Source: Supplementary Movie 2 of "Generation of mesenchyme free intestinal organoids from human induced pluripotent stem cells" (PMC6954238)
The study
The authors differentiate human induced pluripotent stem cells into intestinal organoids in serum-free medium and test whether the organoids can be used to measure the function of CFTR, the chloride channel mutated in cystic fibrosis. In the assay, organoids are given forskolin, which raises cAMP and so activates CFTR, and their cross-sectional area is followed.

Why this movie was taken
It is the DMSO (vehicle, no forskolin) condition for the control line BU1CG, which has normal CFTR and carries eGFP knocked in at the CDX2 locus (green, reporting expression of the intestinal gene CDX2). Live organoids, about day 30 of differentiation, sit in a Matrigel droplet, in differentiation medium that contains cAMP. Single panel, Keyence fluorescence microscope; faint dark outlines are also visible, possibly from transmitted light (not stated). The printed clock (h:min:s, zero = start of treatment) runs from -0:02:30 to 18:12:30. Imaging is stated as every 2.5 min; the file's 220 frames work out at about 5 min apart. Scale bar 250 µm.

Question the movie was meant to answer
What happens to the size and shape of control organoids over about 18 h without forskolin?

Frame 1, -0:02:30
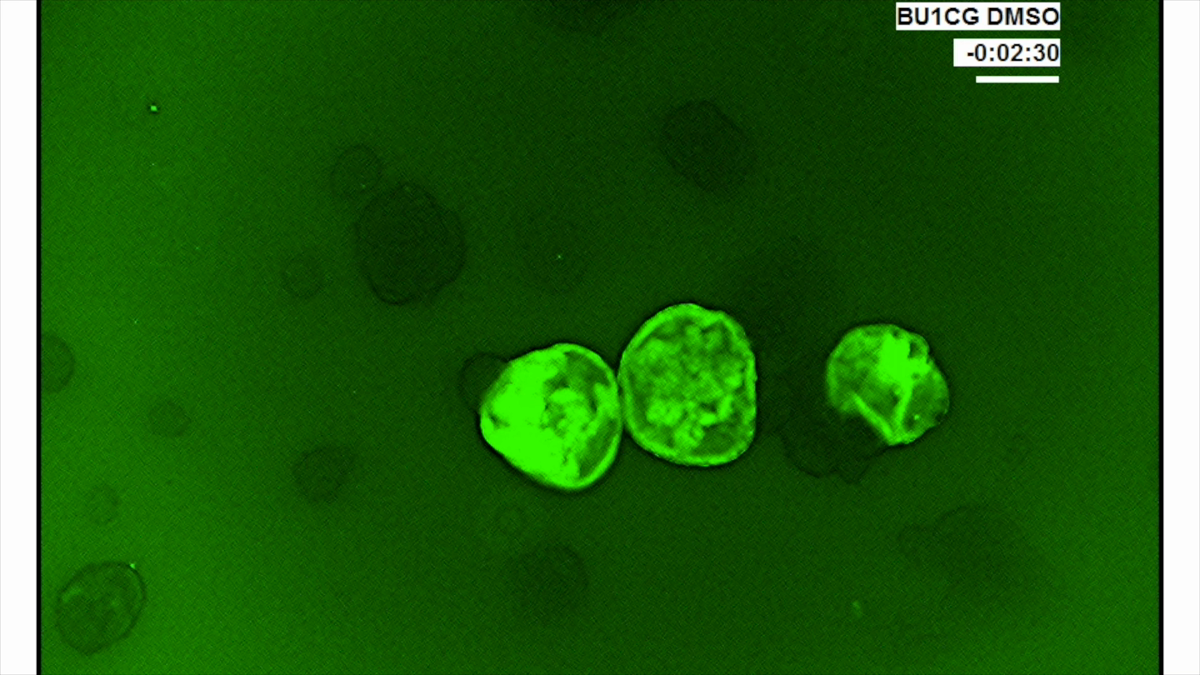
Each organoid is a closed epithelial sac grown from human stem cells, its basal side normally facing the Matrigel and its apical side enclosing a lumen. In intestinal epithelium, cAMP acts through protein kinase A to open apical CFTR. Chloride enters the cells basolaterally through NKCC1 and leaves through CFTR, sodium follows mostly between the cells, and water follows by osmosis. Because tight junctions seal the sac, secreted fluid should stretch it, so cross-sectional area reports net secretion. Here the cells have normal CFTR but receive only vehicle, which tests what they do without a forskolin pulse. The baseline is not zero drive, since the medium already contains cAMP.

Just before treatment, three organoids, roughly 370 to 470 µm across, express CDX2-eGFP strongly, marking intestinal identity. The middle one is already rounded, with a continuous thin eGFP-positive wall around a patchy interior, so it probably holds some fluid; the clumps could be shed cells in the lumen or wall seen face-on. Its left neighbour has a dense mass of signal on one side, probably thicker or folded epithelium. The rightmost is creased exactly where a faint, lobed organoid without reporter abuts it, so the neighbour may be indenting it, although low filling could also leave a fold. A small faint sphere likewise sits against the outer shoulder of the left organoid. These and the other faint spheres show little or no reporter, so they probably express little CDX2, although some lie out of focus.

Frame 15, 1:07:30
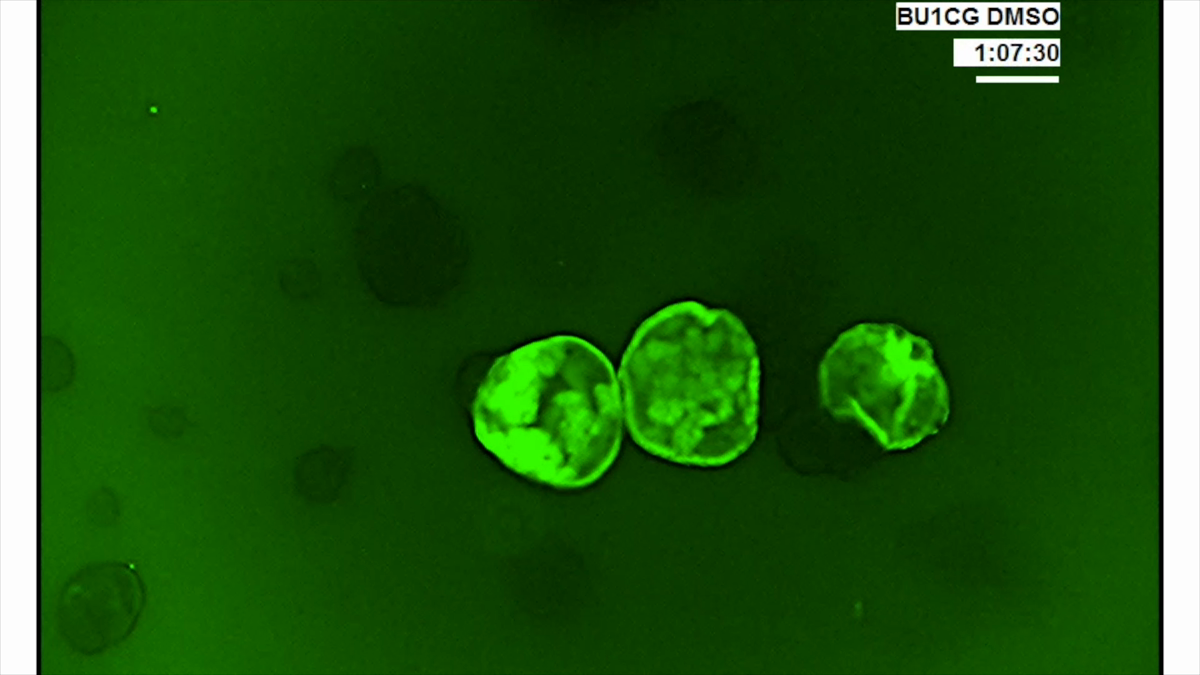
The control organoids are gaining volume without forskolin, as expected if basal cAMP, probably helped by the cAMP in the medium, keeps some CFTR open and fluid slowly entering the lumen. The left organoid's outline has widened by about 7% across, or nearly 15% in area, and the rightmost by about 5% across, a tenth in area, while keeping its crease. The middle one gains only about 3% in area, and a small inward notch deepens in its wall, so that stretch of epithelium is probably not under strong tension; local contraction or slight buckling could both produce it.

Inside the left organoid, the dense eGFP-positive mass separates into clumps with darker gaps, most clearly from about half an hour. Fluid may be parting folded epithelium or packed shed cells, though rotation, a focus shift or the general dimming could contribute. All three walls stay continuous, with no sign of rupture or collapse.

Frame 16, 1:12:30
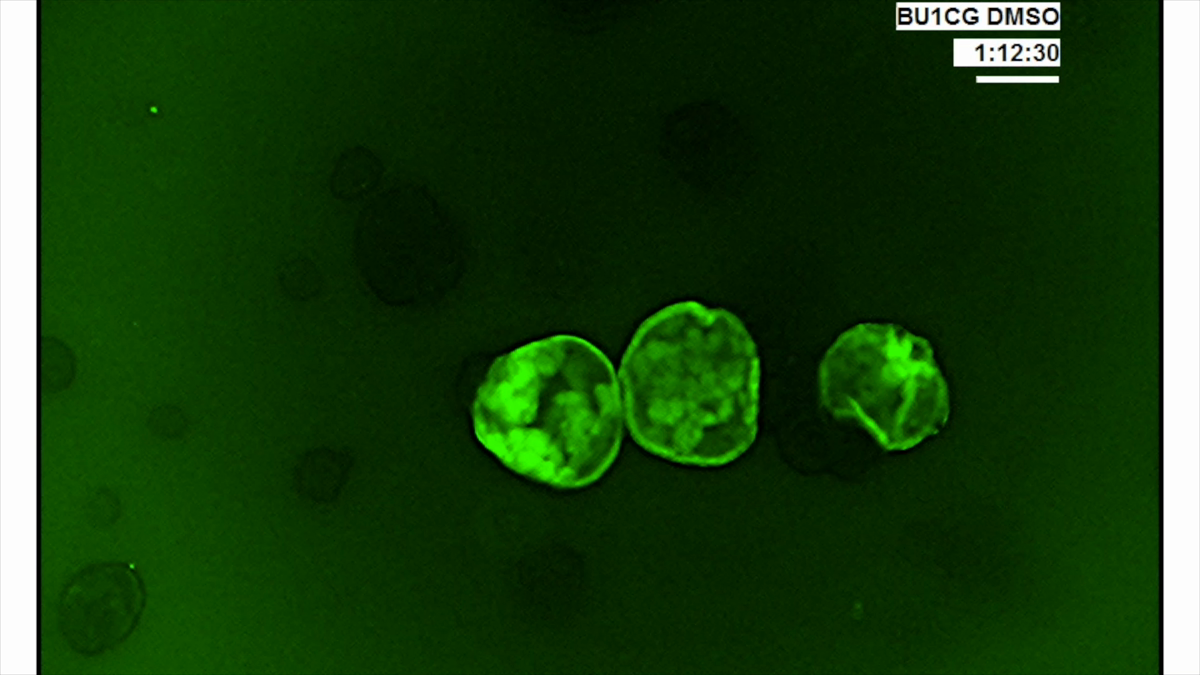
The three eGFP-positive organoids hold their size and shape over these five minutes: the walls stay continuous, the middle organoid keeps its notch, the rightmost keeps its crease, and the clumps inside the left one stay in place. Any fluid entering the lumens is therefore too slow to move the epithelium measurably in five minutes, which fits the small gain seen over the first hour and a weak basal drive rather than a strong secretory pulse.

The CDX2-eGFP signal dims in all three organoids at once, but the cell-free background dims with it, so this is most likely a change in illumination or exposure, not cells switching off CDX2. eGFP is generally stable for many hours, so even a complete stop in transcription would barely lower it in this time.

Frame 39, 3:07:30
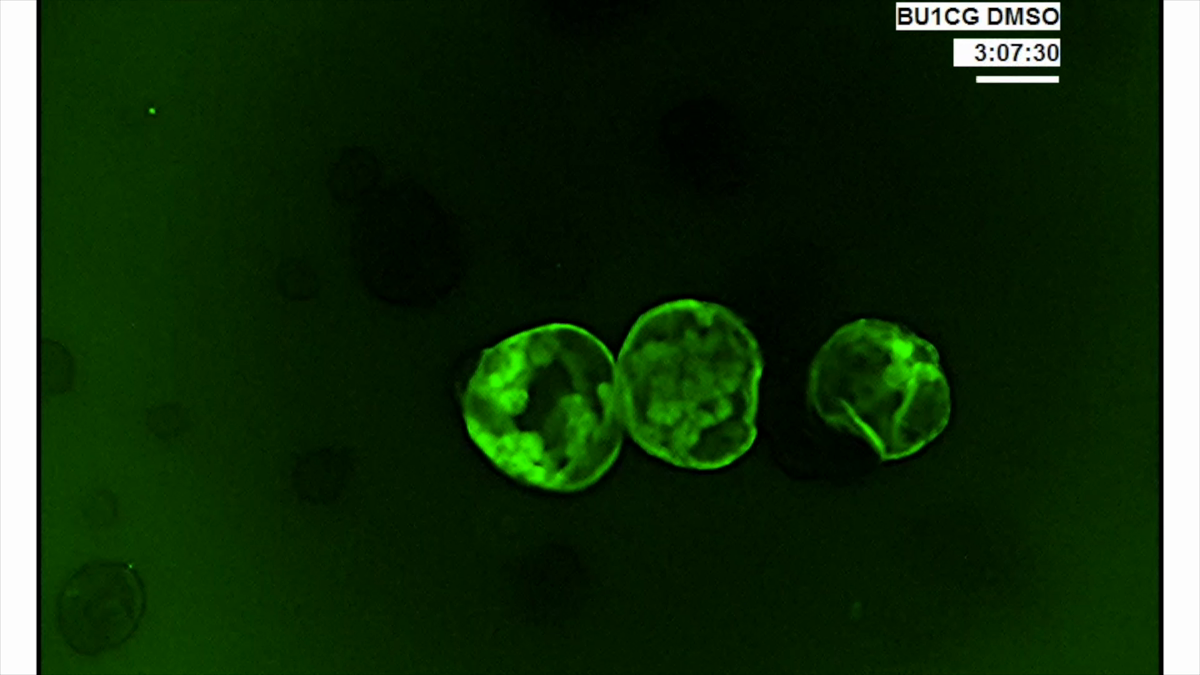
The control organoids keep swelling gradually without forskolin, so lumen fluid is probably accumulating under basal CFTR drive, including whatever the medium's cAMP adds. Over nearly two hours the left and rightmost organoids widen by roughly 8 to 10%, or nearly a fifth in area, and the middle one by about 3 to 4%. The faint sphere at the lower left, with little reporter, also enlarges slightly, by about 3% across. Slow secretion in low-CDX2 cells or an osmotic contribution shared by all the sacs could explain that.

In the left organoid, a clear lumen space widens between clumps that mostly keep their arrangement, as expected if fluid is parting tissue still attached to the wall. The middle organoid's upper notch smooths along its outer contour while an indentation deepens on its right flank. Uneven wall stiffness or an internal fold tethering that site could explain this; local contraction is also possible. The rightmost organoid keeps its crease despite expanding, probably because the faint neighbour still presses into that flank, although a tethered fold could look the same.

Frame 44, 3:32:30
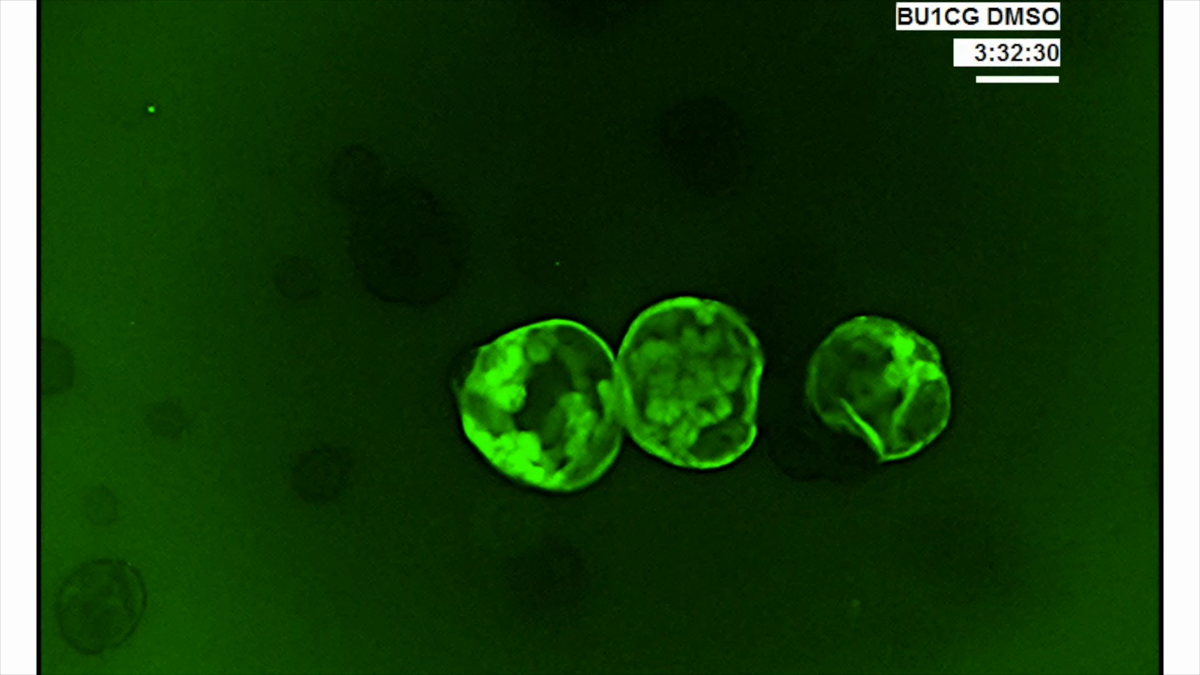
Fluid probably keeps entering the lumens at about the same slow pace, with no sign of a sudden secretory response. The left and rightmost organoids gain roughly 2% across in 25 minutes, close to their average rate over the previous two hours. The middle organoid changes by about 1%, near the limit of what can be measured. A steady rise fits continuous basal chloride secretion slightly exceeding absorption, although slow growth of the epithelium could add to it.

In the left organoid, the clumps keep their places around the open lumen, which suggests they are attached to the wall or packed together rather than floating freely. The middle organoid keeps its flank indentation and the rightmost its crease, so lumen pressure is still too low to push these stretches of wall out, whether they are tethered or, in the rightmost, held in by the abutting faint organoid.

The eGFP signal brightens together with the cell-free background, so this gives no evidence of rising CDX2 expression and supports reading the earlier dimming as a change in illumination or exposure.

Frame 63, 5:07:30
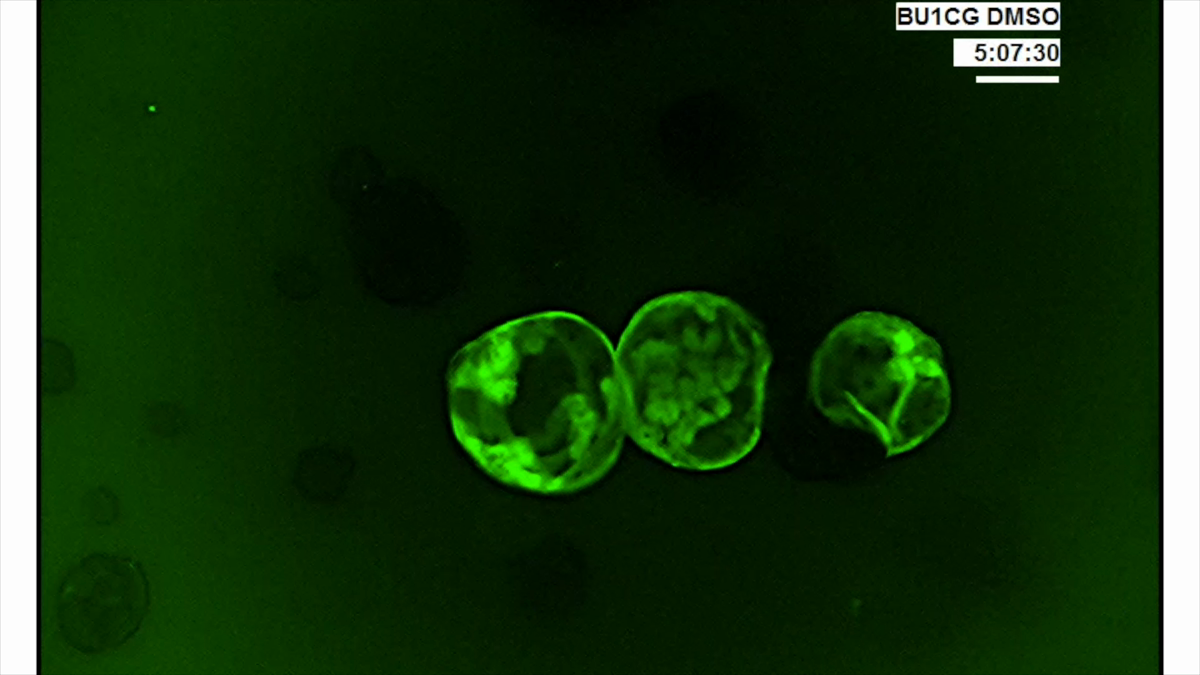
The left and middle organoids keep filling without forskolin, so basal secretion probably still exceeds absorption. Over 95 minutes the left one gains roughly 16% in area, bulging most at its upper outer shoulder, where it spreads over the small faint sphere that abutted it. Its clumps draw apart but stay along the wall, as expected if lumen fluid is spreading attached or folded epithelium. The middle organoid gains about a tenth, and gaps open between its inner clumps. The sharp hook on its flank opens into a shallower, longer concavity, probably because the rising volume is slowly unfolding the wall.

The rightmost organoid briefly loses ground. It grows until about 4:00, then shrinks by about 6% in area over the next 40 minutes, its free walls drawing inward, and refills to its 3:32 size by now. The sac probably lost lumen fluid through a small leak or contracted before secretion restored the volume, though rotation or focus could exaggerate the change. The other two did not shrink, so a fall in the drive common to all is unlikely. Its crease against the faint neighbour persists.

The weakly reporting sphere at the lower left widens by about 4%. Weak CDX2-eGFP does not rule out CFTR activity there.

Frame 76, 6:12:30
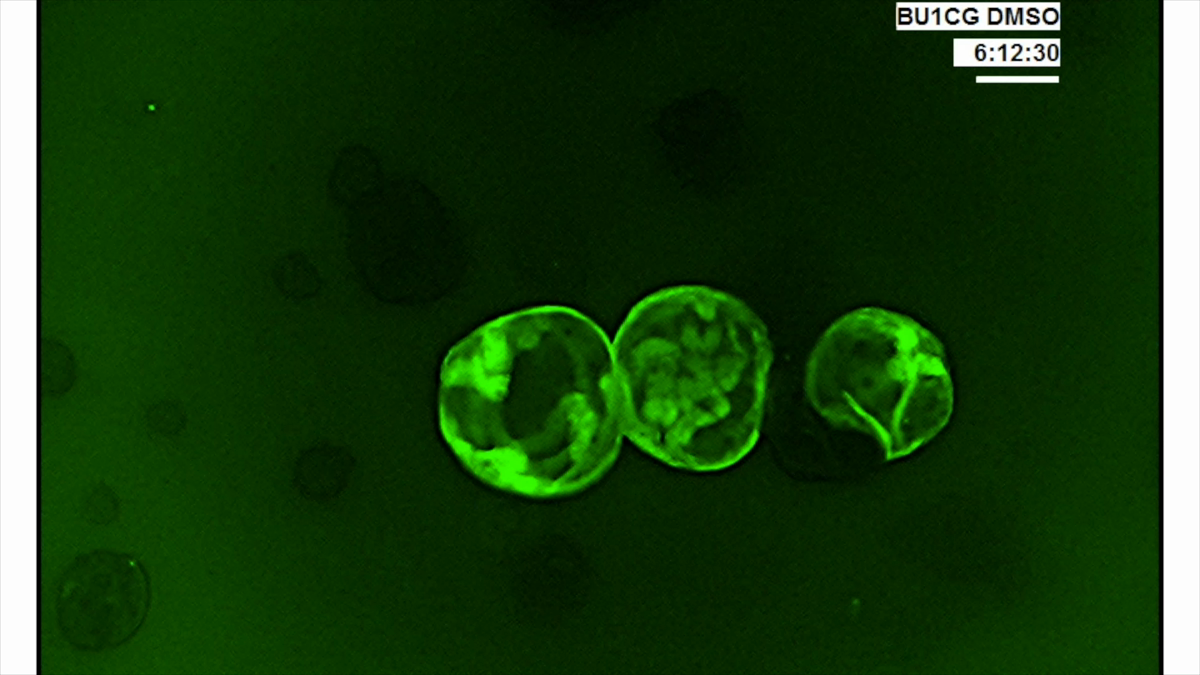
The control organoids keep inflating without forskolin, and the rightmost one, having recovered from its dip, now exceeds its earlier maximum. Over 65 minutes it gains roughly 5% across, or about a tenth in area, so the sac is sealed enough to hold fluid and any leak was brief. Its deep V-shaped crease moves outward with the wall but does not flatten; the faint neighbour still fills the hollow, so contact probably holds this flank in while the rest of the sac takes up the volume.

The left organoid gains about a tenth in area, mostly away from its neighbour. The contact between the two stays nearly fixed, perhaps because adhesion or mutual pressure limits expansion there. The middle organoid gains only about 5 to 6% in area, and its flank concavity and inner clumps persist. The weakly reporting sphere again widens by 2 to 3%, so a slow contribution shared by all the sacs remains possible. The gradual pace still fits basal secretion, although tissue growth could contribute.

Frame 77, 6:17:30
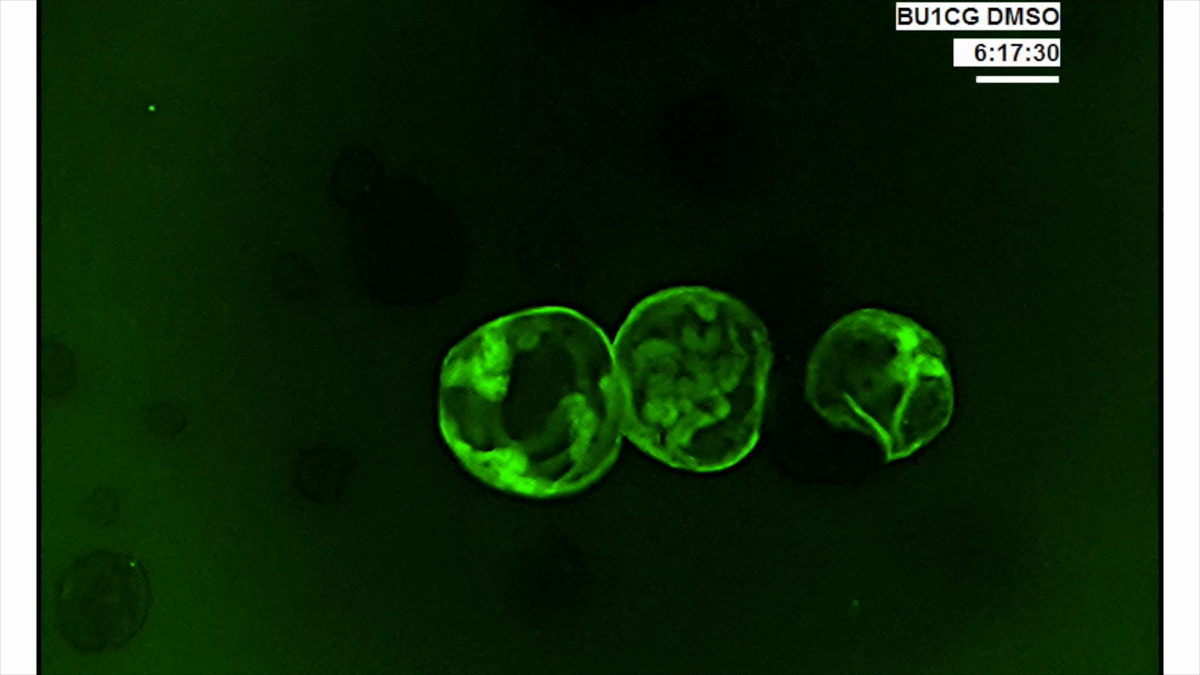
The three CDX2-eGFP-positive organoids hold their size and shape over these five minutes. At the pace of the past hour, the left one should gain less than 1% in area, too little to measure here, so slow basal secretion could be continuing unseen. The stillness does rule out a sudden secretory burst or a leak large enough to collapse a sac. Walls stay continuous, the left and middle organoids keep their contact, and the middle one's flank concavity and the rightmost one's V-shaped crease persist.

The clumps inside the left and middle organoids also keep their arrangement, which again suggests tissue attached to the wall or packed together rather than cells drifting freely in lumen fluid.

The reporter dims in all three organoids along with the cell-free background, as it did near 1:12, so illumination or exposure probably changed again; this is not evidence that the cells are losing CDX2 expression.

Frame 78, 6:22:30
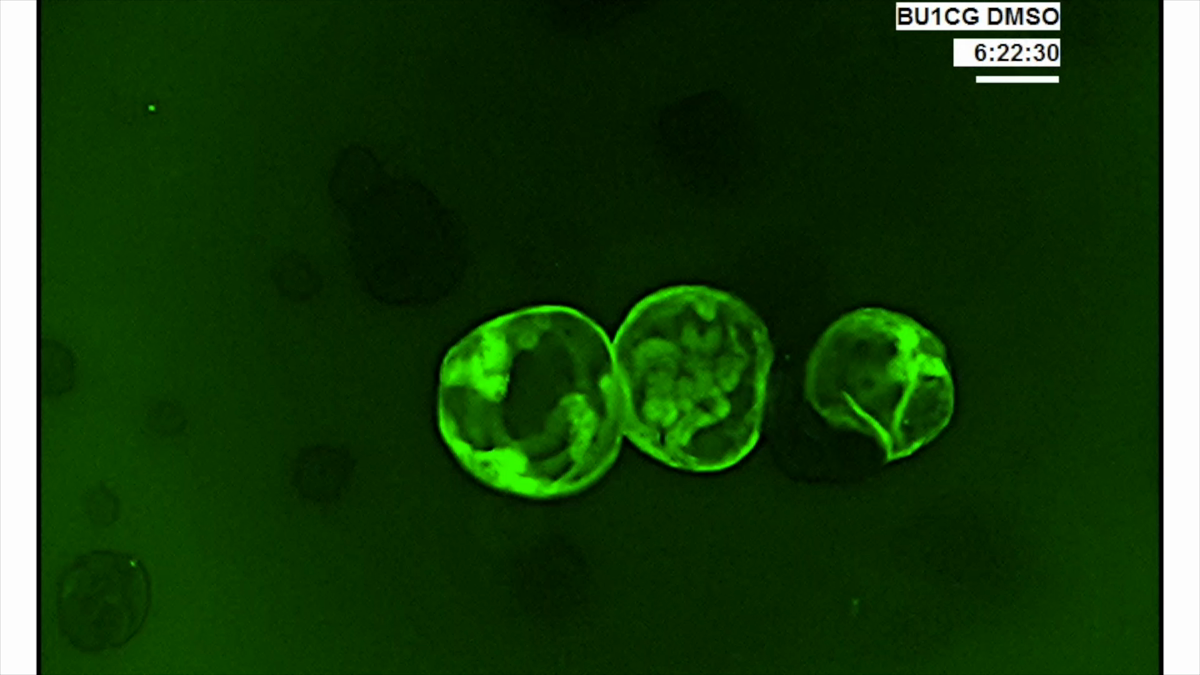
The three CDX2-eGFP-positive organoids again keep their size and shape, with any change in width about 1% or less, so the epithelium neither released a burst of fluid nor lost any through a leak. This is still compatible with slow basal secretion, which would add too little volume in five minutes to be measured. The clumps around the left organoid's lumen and those packed inside the middle one stay in place. The contact between these two, the middle one's flank concavity and the rightmost one's crease also persist, so no fold gave way.

The reporter brightens in all three organoids together with the cell-free background, reversing the dimming of five minutes earlier. Cells could not lose and remake eGFP that fast, since the protein is generally stable and newly made eGFP needs time to mature before it fluoresces. This strengthens the reading that illumination or exposure fluctuates, and CDX2 expression shows no detectable change.

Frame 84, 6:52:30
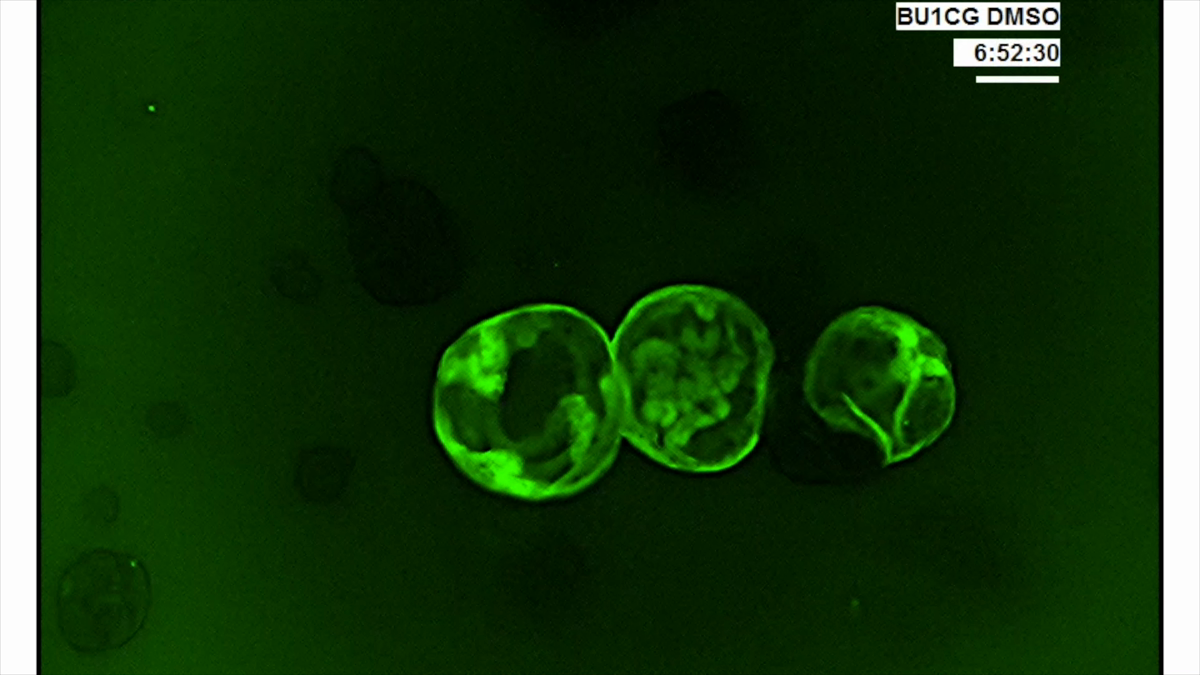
The left organoid keeps filling at about its earlier pace, gaining roughly 2% across, or about 4% in area, over 30 minutes. Treated as a sphere, that is very roughly 1 µl of fluid per cm² of epithelium per hour, a modest flow that slow basal secretion could plausibly supply. Sustained, this pace would double its area in about nine to ten hours, faster than most human epithelial cells divide, so tissue growth alone is an unlikely cause; stretching and unfolding of the existing wall probably supply much of the surface.

The sac expands mainly at its free side, while its contact with the middle organoid and the clumps around its lumen hold their places. The rightmost organoid gains almost as much, nearly 2% across, so it has returned to steady filling, and it keeps its V-shaped crease. The middle one gains about 1%, near the measurement limit, and keeps its flank concavity. Differences in secretion, absorption or wall folding could explain the middle one's slower rate. The weakly reporting sphere may also be widening slightly.

